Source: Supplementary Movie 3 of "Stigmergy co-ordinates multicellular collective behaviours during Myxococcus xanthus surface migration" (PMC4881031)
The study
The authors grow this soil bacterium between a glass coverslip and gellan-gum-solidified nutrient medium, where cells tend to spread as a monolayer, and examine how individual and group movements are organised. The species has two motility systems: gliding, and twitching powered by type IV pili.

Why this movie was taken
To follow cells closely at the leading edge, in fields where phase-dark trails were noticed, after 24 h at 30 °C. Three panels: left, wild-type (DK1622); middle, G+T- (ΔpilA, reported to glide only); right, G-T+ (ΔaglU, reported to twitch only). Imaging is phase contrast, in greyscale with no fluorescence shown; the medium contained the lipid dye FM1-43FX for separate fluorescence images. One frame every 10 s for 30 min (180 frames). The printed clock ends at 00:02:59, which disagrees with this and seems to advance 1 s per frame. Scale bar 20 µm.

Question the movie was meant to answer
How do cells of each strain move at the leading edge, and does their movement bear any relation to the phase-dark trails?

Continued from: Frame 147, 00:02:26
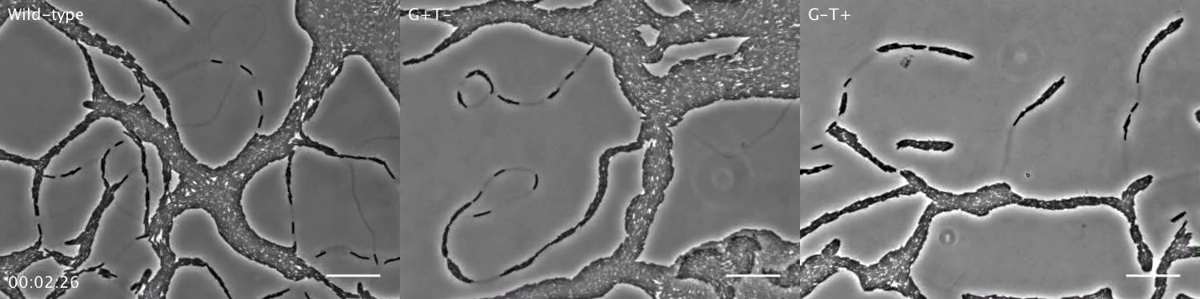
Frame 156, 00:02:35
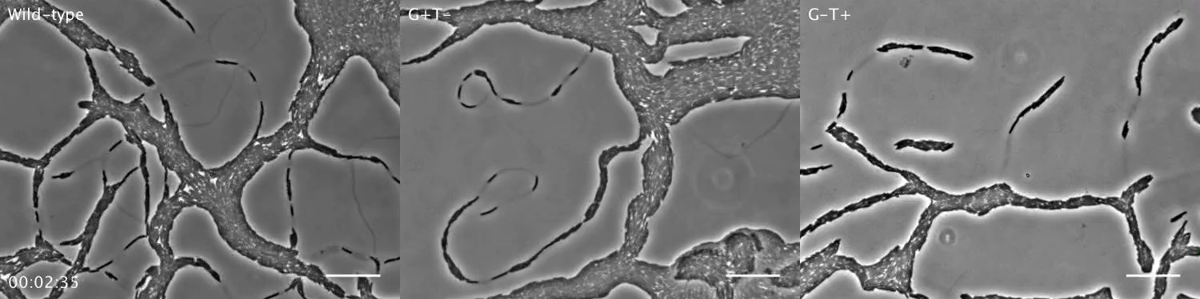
Wild-type cells again trade one connection for another along existing curves. The arc chain's remaining cells move toward the stream end, and a gap there closes into a continuous, bent file late in the interval. Their raft-side path stays faintly dark after it empties. The raft's tip meanwhile pulls away from the file that had joined it to the main stream, so that regained link was brief, as expected if neighbours reverse independently.

Across the stream, the vertical file breaks into spaced cells while its lowest cells gather at the stream below. The elbow-line leader draws back from the next stream and packs against the cells behind it, while the arch that supplied them fragments. The cluster's side spur again reaches the file beside the main stream along its own faint line and joins it, yet the diagonal line below the spur stays visible and empty. Within the main stream, one large gap shrinks while others open near the junction, probably as aligned cells shift and repack.

Glide-only cells redistribute without leaving their curves. Twitch-only cells nearly close a gap in one file, possibly through pilus retraction, while most groups hardly advance.

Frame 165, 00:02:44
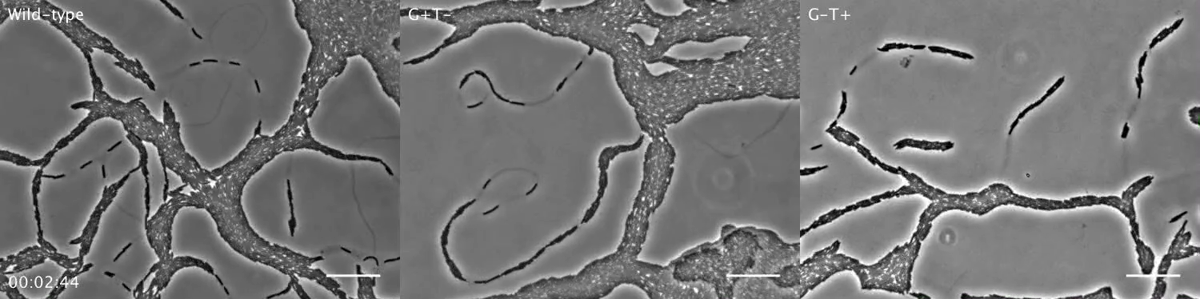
Wild-type cells on one path now regroup after losing both anchors, probably because neighbours reverse independently. Across the stream, the vertical file's top cell slips back into the upper stream within about 30 s, its foot parts from the lower stream about 30 s later, and the remaining cells close up end to end into a free group on the same line, where a faint trail continues above. The arc chain does the opposite: its bent file breaks early, leaving a stub at the stream while the other cells space out along the unchanged curve.

The neighbouring stream beyond the elbow line reseals as the arch disperses further. The arch's last limb cell pulls off the cluster's tip, so the column now runs through its spur into the file beside the main stream. That file parts below, then lengthens back along its route. At the junction, gaps merge into a wedge that nearly separates two arms, probably as cells move apart along them.

Glide-only cells loosen the inner spiral and leave the loop open, yet stay on both curves, as a shared trail would allow. Twitch-only groups barely advance.

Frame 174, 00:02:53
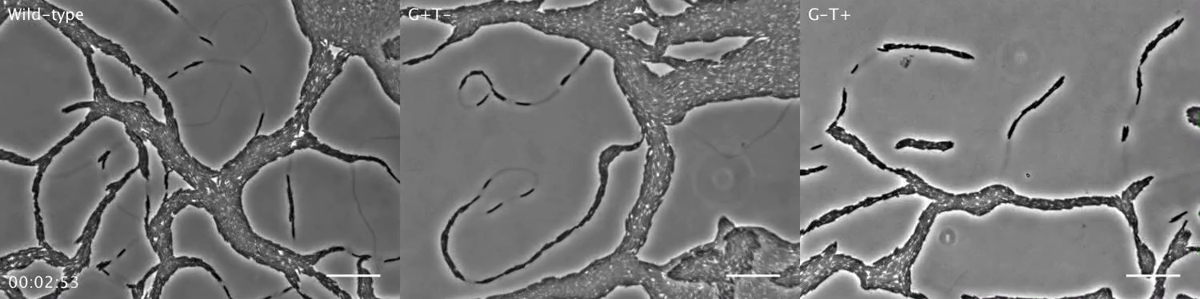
Wild-type cells on the elbow line part in opposite directions, as independent reversals would produce. Within about 50 s, the middle cell moves back to two others from the dispersed arch and they pack into a small cluster, perhaps helped by pilus contacts. The leader slowly enters the neighbouring stream and has merged by about 80 s. The emptied line stays faintly dark, so this mark again outlasts its traffic, whether it is slime or a furrow. Near the cluster's foot, a pair likewise separates along its line: one cell joins a lone neighbour and the other trails. The file beside the main stream thins and breaks late.

The wedge at the junction closes, so the near-separation I described was transient repacking. The raft's tip rejoins the main stream, and the arc chain's spaced cells shift back toward the raft on the same curve.

Glide-only cells now leave one side of their loop empty, but its faint line still marks the curve and the remaining cells keep to it. Twitch-only groups barely move, so here pili alone produce little remodelling.

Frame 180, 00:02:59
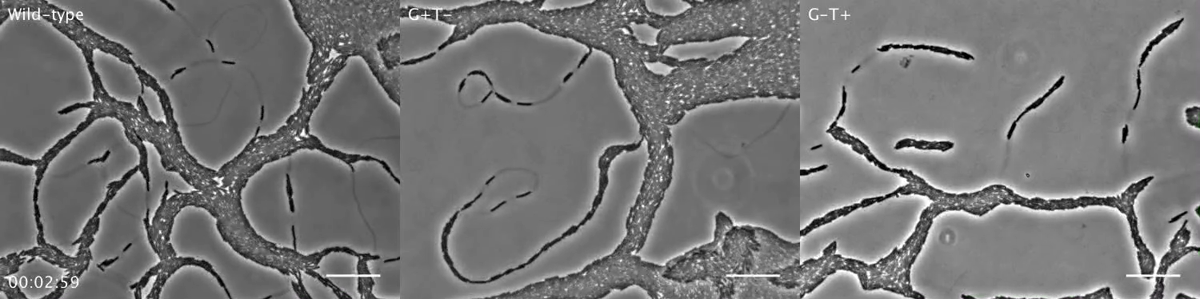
Wild-type cells end as they began, turning and regrouping along marked lines. The cluster from the dispersed arch unfolds over about 50 s: one cell swings out onto the elbow line and the group straightens along it, so that packing was brief. Near the cluster's foot, splayed cells similarly fold into line while the trailing cell edges away along the same faint mark. Beside the main stream, the upper file thins and lengthens downward as the cell below slips toward the stream, the line still visible between them. A nearby thin bridge snaps, the neck narrows without breaking, and junction gaps reopen, so last note's closure was also temporary.

Glide-only cells shift slightly on their curves; twitch-only groups barely move. Across the movie, trails bias where wild-type and glide-only cells travel without compelling them, with only sparse evidence from twitch-only cells. Phase contrast alone cannot separate slime from a furrow.

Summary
*Myxococcus xanthus* cells trapped under gel move along their long axis in rafts, streams and single files, splitting and rejoining them with little net spread. Wild-type cells rework their network throughout the 30 min (times are printed clock; 1 s is about 10 s real). A scout's line becomes a file by 00:27, while other cells turn onto a long trail that had been empty from the start (00:18–00:36). One group crosses the elbow line into the next stream by 01:09. At a junction, cells take separate lines by 01:18, and a pair retraces the diagonal by 01:28. The arch swings onto the vacant elbow line by 01:54, and a leader merges with the next stream by 02:53. The arc chain empties and refills along one curve throughout, probably because neighbours reverse independently. Wide streams also part and reseal (00:27–00:36). In loose files, about 21–46% of wild-type cell area shifts off its earlier footprint per 90 s of real time, against 9–20% for glide-only and 5–11% for twitch-only. Glide-only files open and close while keeping their loop and spiral. Twitch-only cells stay mostly in compact groups, with a few single cells moving. Pili and reversals are not resolved.

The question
Partly answered. Wild-type cells leave, enter and reuse phase-dark trails, including ones long empty (00:18–00:36, 01:18–01:28, 01:54–02:26). In the last two-thirds of the movie, only about 1–4% of loose wild-type cell positions fall on ground not already used. Yet trails do not compel movement: entrances are ignored (00:36, 01:38, 02:26), cells on one line head opposite ways (01:00), and a branching trail inside the arc chain's curve stays empty throughout. Glide-only cells keep to the same curved paths, with trail visible in the gaps. Twitch-only cells move little, but a few single cells travel along faint lines, three of them into the raft or stream (00:51, 01:18, 02:16), where pili could also have pulled them toward neighbours. From other work, gliding *Myxococcus* deposits slime and follows trails (PMC3721248), and twitching bacteria of another species press guiding furrows into similar gel (PMC5253354). One field per strain, with no test of trail composition, leaves slime, a furrow or both possible.

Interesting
First, trails still carry cells after traffic stops (elbow line, empty from about 01:09, reused by 01:54, roughly 7 min of real time). They may act as a lasting shared memory. I am fairly confident of the reuse, less of its cause. Lectin or FM1-43FX staining with surface profiling could separate slime from furrow; furrows pressed into fresh gel would test guidance without slime.

Second, files break where neighbours part in opposite directions, then heal on the same line (01:00, 01:38, 02:44). Unsynchronised reversals could let a group explore without losing its route. Confidence is moderate, since cells within groups could not be told apart. Sparse fluorescent labelling and a low-reversal *frz* mutant should show whether breaks become rarer.

Third, gaps open and close inside wild-type streams, especially near junctions (00:27–00:36, 02:35–02:59), which may reflect stretching by opposing flows. The gaps are clear but their cause is a guess. Mapping cell velocity and alignment would test whether diverging flow precedes each gap.

